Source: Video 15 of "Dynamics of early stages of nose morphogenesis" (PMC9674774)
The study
The author films living chicken embryos by time-lapse microscopy, from the flat blastodisc to the early head, and tracks tissue movements to ask how the nasal area takes shape and what mechanical forces may be involved.

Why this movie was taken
It is the low-magnification overview of the nasal area at the stage when the nasal pit forms; other movies show it at higher magnification. The embryo head is filmed through a binocular microscope at 2X, described as seen "from underneath" (ventral view). Later-stage embryos were dissected to expose the nasal area, normally hidden by head flexure. Single greyscale panel in white light, with no staining or fluorescence; brightness is optical contrast, not a marker. No treatment is described. Stated duration 8 h over 63 frames (about 55 distinct); the frame interval is not stated and the frames shown have no clock. Scale bar 1 mm.

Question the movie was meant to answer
How do the shape of the nasal area and the surrounding tissue change over time, and at what pace?

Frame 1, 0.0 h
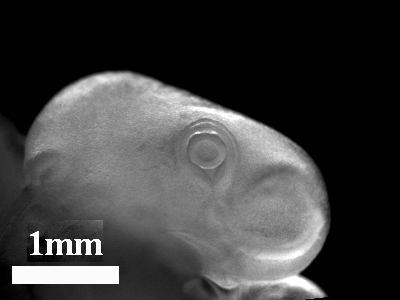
This is the head of a living chick embryo, probably on its third day. The brain vesicles are swelling beneath a thin layer of mesenchyme and surface ectoderm, with the eye as the main landmark. The lens already sits as a round body inside the optic cup, and the wedge below it is the optic fissure, still open and marking the cup's ventral side. The rounded end beyond the eye is probably the forebrain, and the larger dome at the opposite end probably the midbrain.

The nose begins as a thickened ectodermal placode next to the forebrain, in front of and ventral to the eye. In chick and other vertebrates, the placode bends inward into a pit that later forms olfactory and nasal epithelium, while neural-crest-derived mesenchyme builds the swellings around it. The movie asks how fast this area changes shape, and whether it does so along with the eye and brain.

At present I see no sharply rimmed pit. A broad oval, bounded by a shaded arc and a bright rim, fills the region between eye and head tip. It could be a shallow nasal field or the forebrain wall seen through the skin; unstained contrast cannot separate these. Its later deepening or narrowing would help decide.

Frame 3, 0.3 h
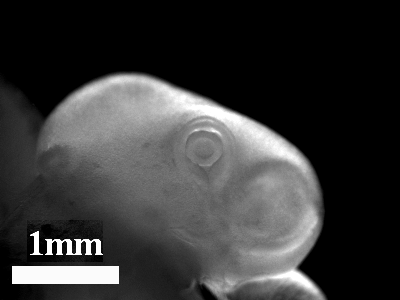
The head is shortening rather than growing, by roughly 6–7% end to end in about 20 minutes. Most of this comes from the midbrain end, which draws in toward the eye, while the forebrain tip retreats less and the lens and its surrounding ring barely change size. Growth would enlarge the vesicles, so this is probably a mechanical adjustment: dissection may have let fluid pressure fall in the brain, or the tissue may be contracting after handling. A slight tilt of the head could also foreshorten it.

The optic fissure is narrowing below the lens, but it is still an open wedge, with its two lips meeting only toward the ventral point. Its margins may be drawing together passively as the surrounding tissue relaxes. Fusion is not expected yet: in chick the fissure is still fully open at HH stages 25–27, about day 5, and fusion begins around stage 27–28 (PMC6606025).

Between eye and head tip, the oval's shaded boundary now forms a more complete, rounder outline. At about 0.8 mm across, wider than the optic cup, it seems too large for a pit alone and better fits a forebrain vesicle, perhaps with the nasal field over it. No distinct pit has appeared.

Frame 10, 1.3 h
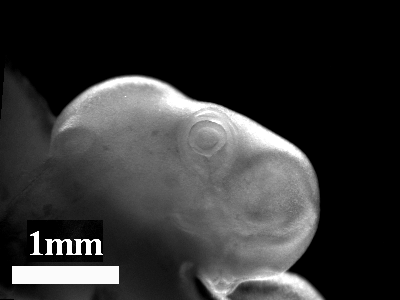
The brain is still losing length, and its vesicles are becoming more separate. The head shortens by about another 6%, again mostly at the midbrain end. Its smooth dorsal profile gradually dips between the midbrain dome and the eye, deepening from about 0.6 h. Continued loss of fluid pressure could let the wall sag there, while contraction at the vesicle boundary would look similar. The lens hardly changes size, but its gap to the dorsal edge falls from roughly 0.28 to 0.16 mm, so rolling of the head may contribute.

In the forebrain region, the lower margin of the oval changes from a smooth arc to an uneven, folded border, with darker patches just inside. A slackening brain wall probably explains this better than placode invagination, since no single rimmed pit has formed.

The optic fissure draws in from an open wedge to a thin slit by about 0.6–0.7 h, then persists as a fainter line below the lens. Its lips have probably come close together as the cup settles; a line still separates them, so this is narrowing rather than fusion.

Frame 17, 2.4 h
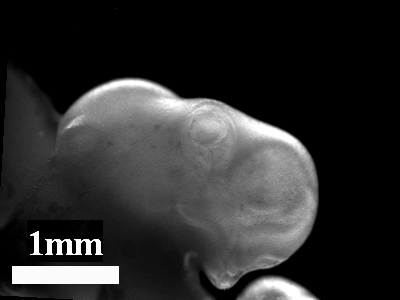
The head is now tipping as a whole, on top of a slower shortening of about 2–3%. From about 1.8 h the tissues rise in proportion to their distance in front of the midbrain: the nasal and forebrain region by roughly 0.12 mm, the eye by about half that, and the midbrain surface hardly at all, a turn of 4–5°. This pattern fits a nearly rigid swing rather than local growth or a straightening of the brain. The rounded tissue beneath the forebrain, probably the heart, draws away at the same time, so loss of that support or drift of the embryo could release it. More of the underside comes into view, including a small prominence probably at the edge of the mouth.

The dip behind the eye sharpens and a shallower one appears in front of it, leaving the optic cup as a bump in the profile. The stiffer eye may be holding its shape while the brain wall beside it gives way, though the turning head also changes which tissue forms the profile.

The optic fissure remains a fine line below the lens, clearer again by 2.2 h, so a seam persists. In the forebrain oval, a ridge sharpens inside the lower border as the outer dark fold fades; this still looks like wall folding, with no rimmed nasal pit.

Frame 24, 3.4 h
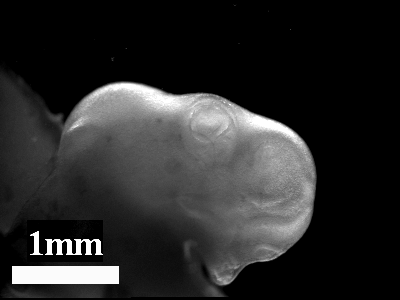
A small nasal field is beginning to stand out in the forebrain region. By 3.4 h a curved border separates shade on the eye side from a paler, rounded patch in front of and ventral to the eye; nothing as definite lay there at 3.1 h. This could be the placode's edge starting to bend, although a closed rim is absent and depth cannot be read. The head's recent turning may also have brought it into better view.

The whole-head tipping finishes by about 2.8 h, which accounts for much of the eye's rise of 0.05–0.07 mm and probably some of the midbrain's sinking. Little further shortening follows, only about 2–3% over the hour. The hollow in front of the eye deepens, whereas the one behind becomes broader and gentler; a firmer optic cup beside softer brain remains possible, but head position contributes.

At the eye, the lower border of the lens opening becomes a distinct V from about 2.7 h, with its point meeting the fissure line. This is probably the optic cup's rim notched by the fissure lips, so the fissure still shows as a seam.

Ridges in the lower forebrain oval sharpen into nearly parallel folds, as in a buckling wall.

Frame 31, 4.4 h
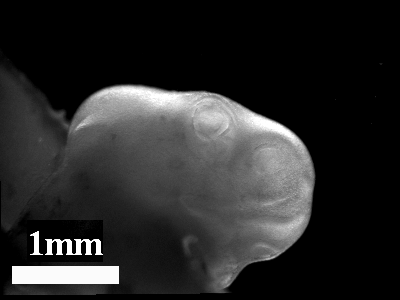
The nasal placode is probably starting to bend, because a definite edge has formed around it. The border seen at 3.4 h gains a fine dark line on its dorsal and eye side from 3.6–3.7 h, and by 4.0–4.4 h this has a pale inner lip, curving around a paler disc about 0.3 mm across. In the author's companion movies of this process, a similar arc around a pale disc is labelled as the nare, which supports the identity. The larger oval is then probably forebrain beneath. The disc's centre does not darken and its side toward the head tip has no visible edge, so a shallow bend fits better than a deep pit.

The head shortens by another 3–4%, more than last hour, again from the midbrain end. Surface tissue there moves toward the eye and very slightly dorsally while the dome's crest sinks about 0.03 mm, which could reflect some rolling alongside slackening. The eye itself rises by only about 0.01 mm, so the hollow behind it flattens largely because the midbrain crest sinks. The V below the lens gives way to a rounder border, but the fissure blurs, leaving closure unresolved.

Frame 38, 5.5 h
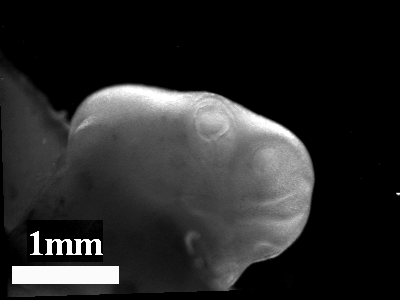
The nasal edge extends further around the placode while the rest of the head comes almost to rest. By 4.9–5.2 h the fine dorsal line continues as a pale rim down the eye side and round the ventral margin, enclosing roughly half the disc. Shade gathers as a crescent just inside this rim, so the bright part narrows from about 0.3 to 0.25 mm while the outer border stays in place. A placode whose margin stands up as its floor tilts inward would look like this, so a shallow pit is becoming likely. Its side toward the head tip stays undefined, and by 5.5 h the ventral rim has softened again.

The head shortens by no more than about 1%, and the midbrain dome and eye each shift by about 0.02 mm or less. The slackening or contraction that dominated earlier has probably nearly run its course. The tilting image margin suggests the movie was realigned, which would hide some whole-head rotation.

The forebrain folds remain, the upper one running slightly longer toward the eye. Below the lens, the rim is angular again and a fine line reappears by about 5.2 h, so the rounder border at 4.4 h did not signal closure of the optic fissure.

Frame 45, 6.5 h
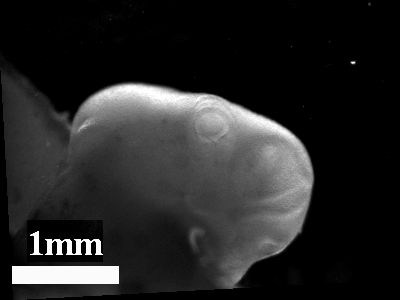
The nasal field is changing locally while the head as a whole has nearly settled: length falls by only about 1%, and the midbrain crest and eye each move about 0.02 mm or less. This extends the slowdown and suggests that the early collapse or contraction is largely over.

The pale part of the nasal field shrinks from about 0.25 to 0.17 mm and shifts dorsally by roughly 0.05 mm, as shade widens on its eye side. The placode may be bending further so that less of it faces the light, or the surface may be contracting; the author associates nasal contraction with pit formation in companion movies. The curved edge softens from about 5.5 h to 6.4 h, but the forebrain folds and eye lose sharpness over the same time, so poorer focus probably explains part of the fading and it does not show the pit flattening. A closed rim is still not visible.

The upper forebrain fold lengthens toward the head tip and reaches the profile, so the wall is probably still buckling. Below the lens, the rim keeps its notch and the fine fissure line remains intermittently visible, so fusion is still not shown.

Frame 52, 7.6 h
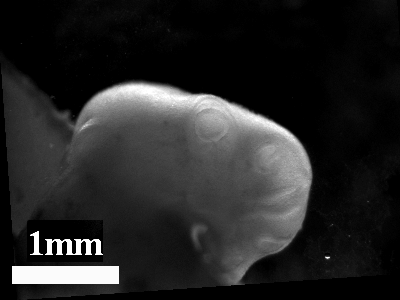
The nasal pit's rim becomes visible again, around a floor that now has more relief. By 7.0 h a short oblique groove divides the compact pale core, and from about 7.1 h a curved lip shows on its eye-side and ventral margin. By 7.4–7.6 h this forms a partial oval rim roughly 0.27 mm across, separated from the core by a thin shaded groove. It occupies the same place as the rim seen near 5 h, so it is more likely the same edge than a new structure. The forebrain folds and eye do not sharpen as it returns, so a general improvement in focus is a weaker explanation than local shape change, with the lip rising or the floor sinking. The rim remains indistinct toward the head tip and depth cannot be measured.

The head still shortens by about 2%, mainly at the midbrain end, and the hollow just behind the eye deepens again, leaving the optic cup more prominent. The lower forebrain folds become more curved and wavy, suggesting that slow wall buckling continues alongside local nasal shaping. The notch below the lens persists, without evidence of fissure closure.

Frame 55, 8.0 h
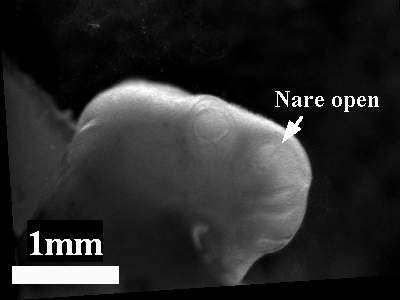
The nasal placode is probably a shallow, open pit by the end of the movie. The author's "Nare open" label supports its identity: the arrow points just beside the small oval I have been following, so this is the nasal area and not simply forebrain wall seen through the skin. The label is the author's reading, though, and does not itself show depth. A fine, dark curved line still bounds the pale core on its eye side and dorsally, as expected at a pit's edge. The ventral lip seen at 7.6 h softens from about 7.7 h, and the eye blurs further, so focus may contribute; I see no clear further deepening.

The head as a whole barely changes: the eye and forebrain tip stay in place and the folds persist. Over 8 h, the brain's early collapse or contraction was thus larger than the local nasal shaping, which became recognisable at about 3.4 h, after most of the shortening and after the whole head had tipped. Optic fissure closure remains unproven.

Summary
In the chick head, fluid pressure helps expand the brain: about 15–25 Pa was measured in the lumen between HH stages 13 and 21 (PMC7618324). The nasal placode, a thickened surface ectoderm beside the forebrain, starts to bend into a pit around stage 17 (PMC4736041). Here two processes overlap. From 0 to 1.3 h the head shortens by about 12%, mostly at the midbrain end, and a dip forms behind the eye. Shortening then slows, reaching about 20% by 6.5 h and slightly more by 8 h. The brain has probably lost pressure or contracted after dissection, with some rolling. Between 1.8 and 2.8 h the whole head also tips by about 7° as tissue beneath it, probably the heart, draws away. The lens hardly changes size. The optic fissure narrows from a wedge to a slit by about 0.7 h. The lower forebrain border becomes uneven by 1.3 h and carries nearly parallel folds by 3.4 h. A curved nasal border appears at 3.4–3.7 h around a pale disc about 0.3 mm across, and a rim encloses roughly half of it by 4.9–5.2 h. The pale part narrows to about 0.17 mm by 6.5 h, and the rim, after fading, is visible again at 7.4–7.6 h. It is probably a shallow pit; the author labels it "Nare open" at 8.0 h.

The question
The movie answers this partly. The surrounding tissue changes first and fastest: comparing 0.0 with 1.3 h shows rapid shortening, and 4.4 with 6.5 h shows the slowdown. The nasal area changes later and more subtly, from a broad oval without a distinct nasal outline (0.0–3.1 h) to a bordered disc (3.4–4.4 h), a half rim with inner shade (4.9–5.2 h), a smaller pale spot (6.5 h) and a returning rim with a grooved centre (7.0–7.6 h). The author describes the pit as forming abruptly, with apparent stress relaxation. The border does appear within about half an hour, but head turning had just changed the view, and nothing here measures stress. Depth, a closed rim and the moment of opening are not visible, focus affects the outline, and the pace may not be normal because the head shrinks.

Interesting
1. The lens keeps its size to within about a tenth while the head loses about a fifth of its length. The eye may be stiffer, or its fluid separately sealed; alternatively part of the head's loss is foreshortening, which a nearly spherical lens would not show. I am confident of the difference, less of its cause. Puncturing or re-inflating the midbrain, with pressure recording, imaging in depth and indentation of both tissues, would test this.

2. The lower forebrain forms nearly parallel folds, one reaching the profile. A slackened wall may be buckling along a preferred direction; skin wrinkling is the alternative. Confidence is moderate. Optical sections would show which layer folds, and blocking myosin would test contraction.

3. The nasal edge appears first on its dorsal and eye side, spreads ventrally, and stays indistinct toward the head tip. Bending may start at one margin, or lighting and tilt may hide the other. Companion movies show the same arc first on one side of a pale disc, without the parallel folds, so brain buckling may not be needed for it. Confidence is moderate for the order, low for the cause. Chick placodes need BMP signalling for apical RhoA and actin and for invagination (PMC4736041), so membrane-labelled imaging in depth, with actin and myosin staining at each margin, would test whether constriction starts there. Comparing intact with deflated heads would test whether brain collapse affects the pit.

